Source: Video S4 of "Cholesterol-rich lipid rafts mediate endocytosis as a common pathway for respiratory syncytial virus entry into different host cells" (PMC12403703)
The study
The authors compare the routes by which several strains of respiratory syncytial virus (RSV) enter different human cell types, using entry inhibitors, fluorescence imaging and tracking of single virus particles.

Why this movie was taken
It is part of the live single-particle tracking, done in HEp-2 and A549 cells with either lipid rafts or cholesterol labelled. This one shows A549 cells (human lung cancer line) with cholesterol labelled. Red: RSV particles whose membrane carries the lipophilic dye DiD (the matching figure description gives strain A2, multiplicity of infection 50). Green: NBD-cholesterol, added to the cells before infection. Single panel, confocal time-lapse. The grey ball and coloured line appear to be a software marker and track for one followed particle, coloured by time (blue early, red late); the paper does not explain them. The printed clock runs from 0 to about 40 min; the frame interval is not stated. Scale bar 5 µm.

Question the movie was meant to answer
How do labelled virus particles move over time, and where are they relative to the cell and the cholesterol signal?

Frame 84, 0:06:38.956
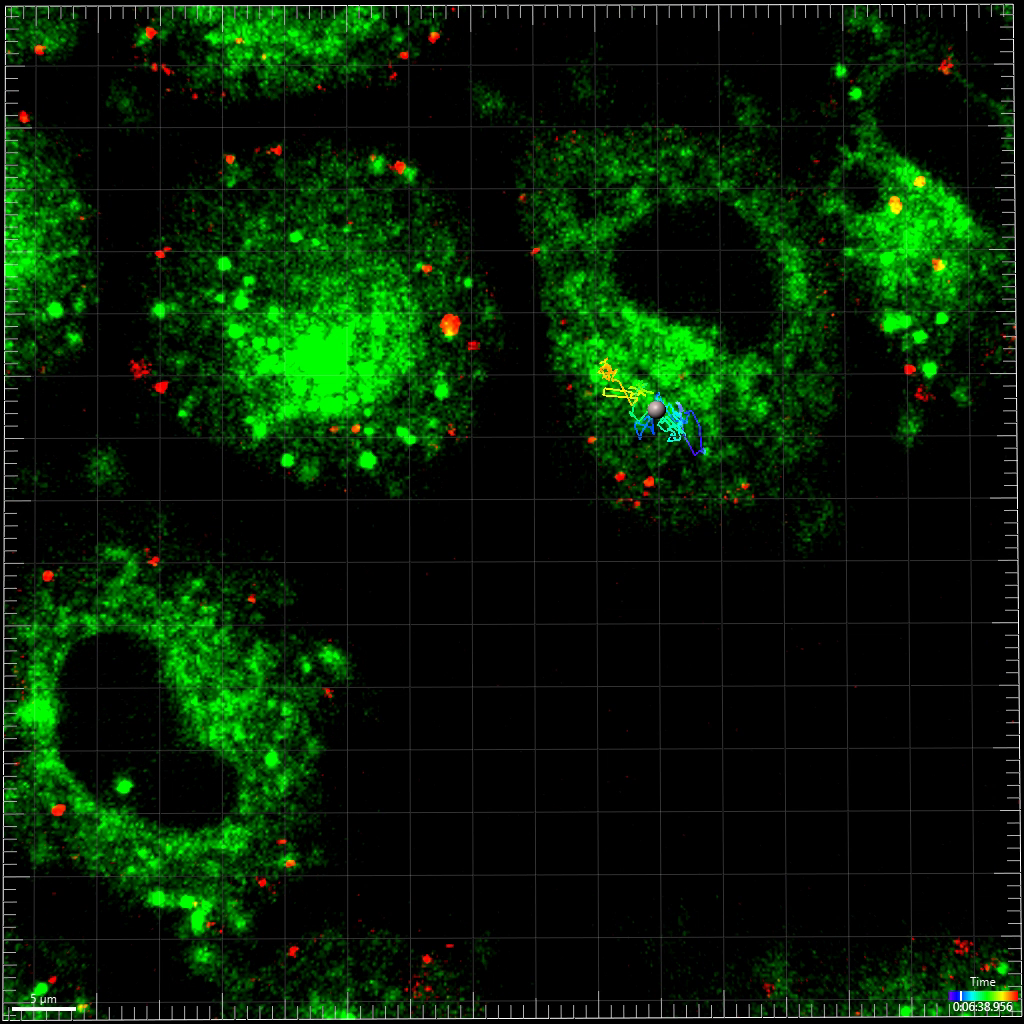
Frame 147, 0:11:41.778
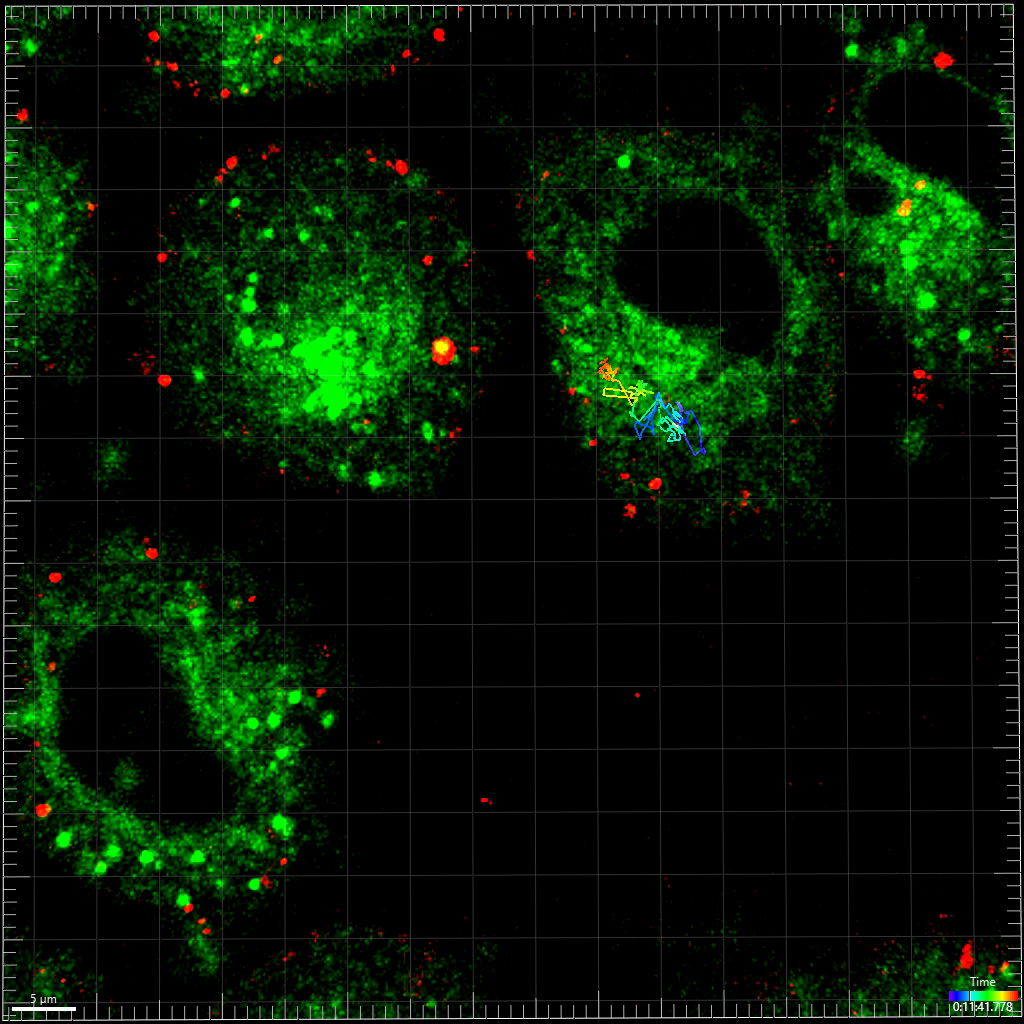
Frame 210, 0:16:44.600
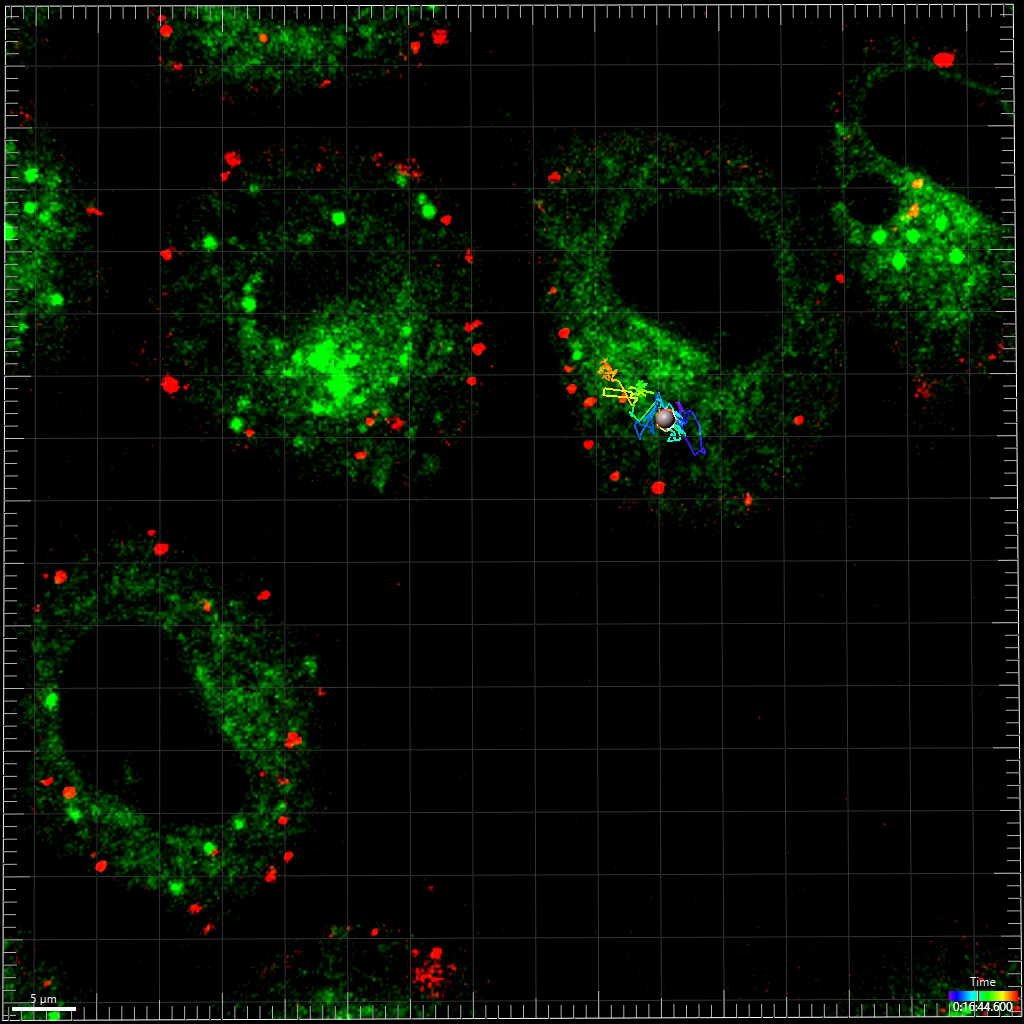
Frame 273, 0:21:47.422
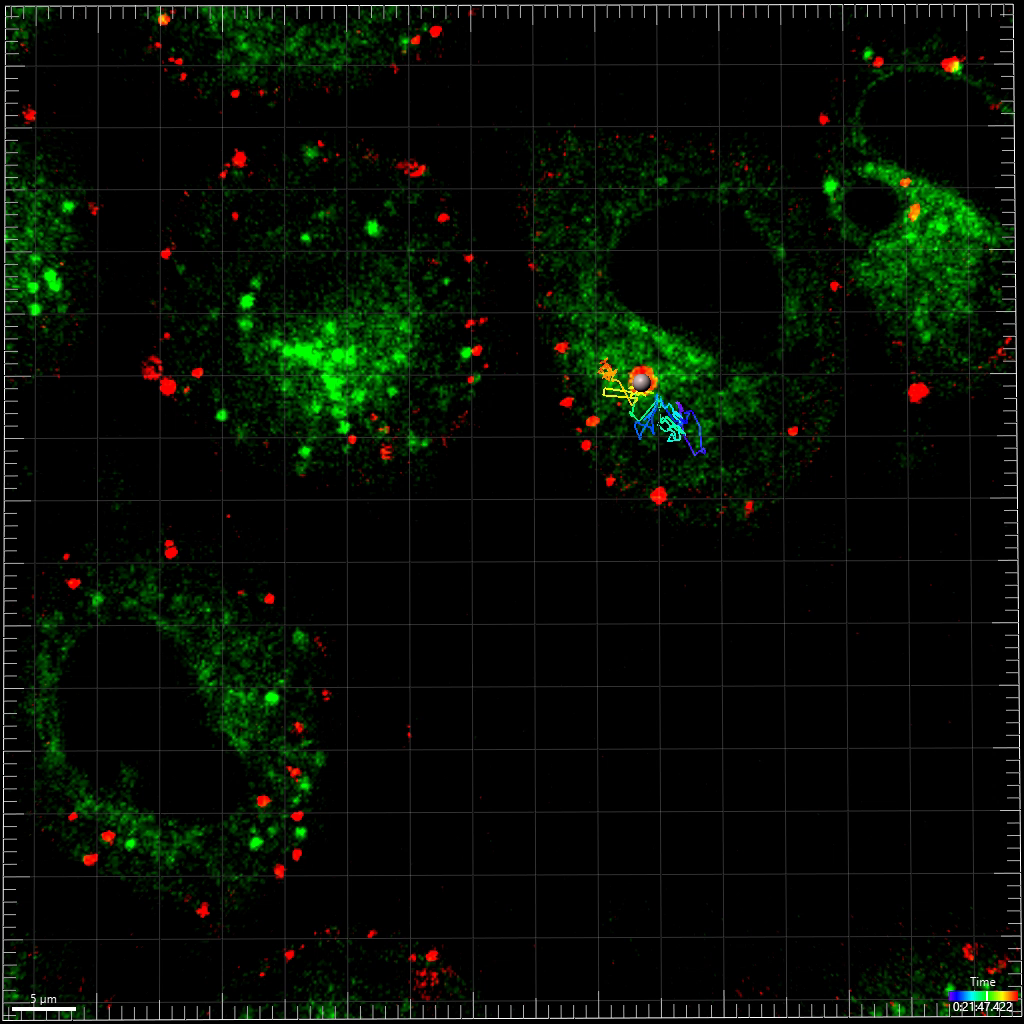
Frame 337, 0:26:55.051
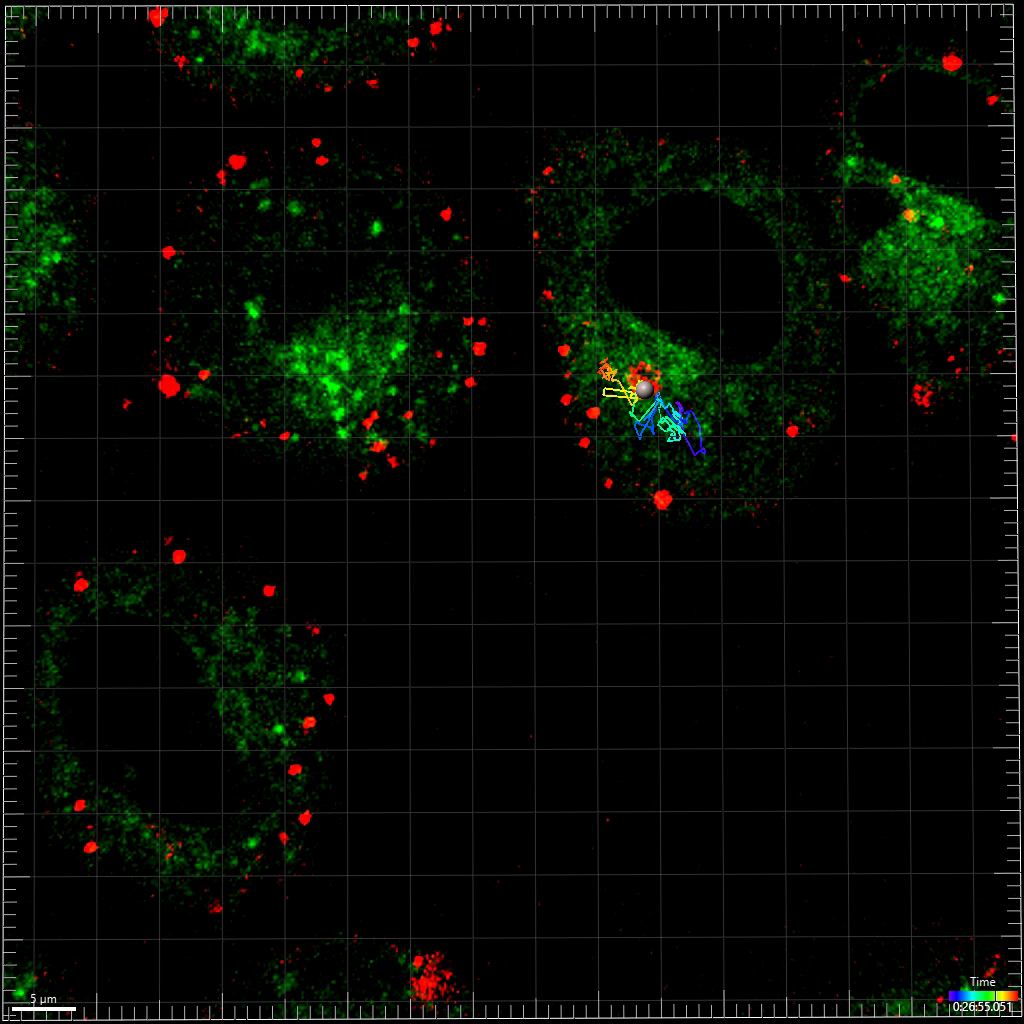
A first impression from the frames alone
Fixed margin virus spots grow brighter and larger in place over the whole recording. Seen: the two DiD spots on the upper margin of the lower cell are small and sometimes faint in the first minutes. They stay at nearly the same place and become steadily larger and more solid until about frames 400-440. The margin spot on the rounded cell also grows until about frame 343. Known: DiD at high density in an envelope can self-quench, so lipid mixing or dilution can raise its signal. Inference: growth at fixed sites is more specific than the field-wide DiD rise in the summary. It suggests that certain surface sites gather virus one particle at a time, or that bound particles brighten without moving (hemifusion, or dye transfer into a confined membrane patch). Slow focus drift toward the margin plane would mimic both.

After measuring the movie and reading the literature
Virus spots seem to grow as focus shifts
The red virus spots at the cell edges do look bigger over 40 minutes, but in this one movie their size rises and dips along with the apparent size of two cell nuclei, so a shift of the imaged plane through the cells is the likeliest main cause, with newly arriving and overlapping virus adding to it; true brightening by fusion was not shown.

Respiratory syncytial virus with a dyed membrane appears as red spots along the edges of A549 cells, and the first reader saw several swell in place. That could mean that some surface sites gather virus, or that particles brighten as membranes merge. No z-stack, bead or inhibitor movie exists, so the cause can only be inferred.

The swelling is in the pixels: 31 of 48 long tracks grow more than 1.5-fold. But the spots are not fixed, moving up to about 3 µm with the cell edge, and growth is not steady. The right spot on the lower cell nearly vanishes at frames 30-45, both spots shrink at 240-270, and both drop near 430. Other margin blobs switch between solid and faint speckle and back. Brightness is clipped, so only size can be measured.

The most telling comparison is with the nuclei, dark holes in the cholesterol signal whose cross-section depends on where the optical section cuts the cell. In both cells measured, nuclear area falls to about frame 40, rises to 215, dips at 253 and rises again. Median spot area follows: correlation with slow trends removed is 0.69 for one nucleus and a borderline 0.31 for the other, and 23 of 27 tracks are positive. At times after frame 150 when both nuclei have the same size, spots present throughout hardly differ (1.04-fold; the named pair 1.03 and 0.95). I infer a shift of the imaged plane, by stage drift or changing cell height, as the likeliest main cause.

Several results limit this. Elapsed time fits the slow rise as well as the nuclei do. The first 150 frames, where most growth occurs, cannot be matched on both nuclei, and matching either one alone leaves 1.4- to 3.1-fold growth. The wider set of tracks still gains 1.10-fold at matched nuclei. The late jump of the named spots is not shared across the field. Real arrival probably adds: cell-associated blobs rise from about 59 to 100 per frame, and the left spot gains about 60 pixels at 386-396 as its neighbour disappears into it, although hosts also shrink when neighbours appear.

Fusion-related brightening is unlikely but untested. In DiD-labelled dengue virus it is sudden, and in the nearest RSV study it appeared in intracellular spots. Of three other movies, one (HEp-2, cholesterol) shows growth and two with rafts do not.

The paper does not mention spot growth, though its Fig 2B shows larger late spots.

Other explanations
1. Real recruitment/coalescence at margin sites as the main cause (about 25%). For: new spots, visible merging, unexplained early growth and 1.10x residual. Against: reversible losses; common dips tied to nuclei; almost no residual growth of persistent spots at matched plane after frame 150; single arrivals not resolved during the early smooth rise.

2. DiD dequenching or hemifusion at surface sites (about 7%). For: 45 µM dye labelling; DiD dequenching is an established fusion signal; the early smooth rise is not excluded. Against: the known signal is sudden, here slow and reversible; spots stay compact; shared dips not expected; no rise in two raft movies with the same virus dye. Untestable with clipped pixels.

3. Display gain or contrast change (under 5%). Free specks show no size trend, but only about 7-15 specks per block.

4. Cell rounding or contraction instead of stage drift: cannot be separated, included in the 60%.

5. Green bleaching unmasking red (under 3%): red is read in its own channel.

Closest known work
PMC12403703 (source; opened): same movie; spot growth not reported.

PMC3623752 (opened; nearest): RSV in HeLa and A549, R18/DiOC dequenching in HeLa. Same: lipid-dye RSV followed live, lipid signal rising over time. Differs: virus bound cold and washed; dequenching in intracellular spots after about 60 min (FACS from 30 min), not enlarging surface spots. It also cites earlier work on plasma-membrane fusion and on docking at cholesterol-rich domains with hemifusion.

PMC2592694 (opened): DiD-dengue virus; fusion as a sudden DiD rise, primarily in Rab7-positive late endosomes. Same dye; different virus, place and kinetics.

PMC4667933 (not opened; listing): metapneumovirus, R18 dequenching.

Left as new: only the unproved residue, enlarging RSV spots at the cell margin by coalescence; no paper on it was found in 7 searches (38 and abstracts only; not exhaustive).

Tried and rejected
Stepwise-arrival test from integrated DiD: undecided, most spot pixels clipped. Satellite-merging test: positive but partly mirrored when satellites appear. Matched-plane test: supports focus after frame 150, cannot be done with both nuclei before, and single-nucleus matches go against focus as the only cause. Regression: slow trend cannot separate time from nuclei. First nuclear measures (part of) failed from bad seeds or leaking segmentation and were replaced by outlines checked on the images. Two rounded-cell seeds (roundTopL throughout, roundL before frame 205) found nothing or jumped. Green frame-to-frame change showed no single focus jump. First summary of other movies crashed on a blank frame and was redone.

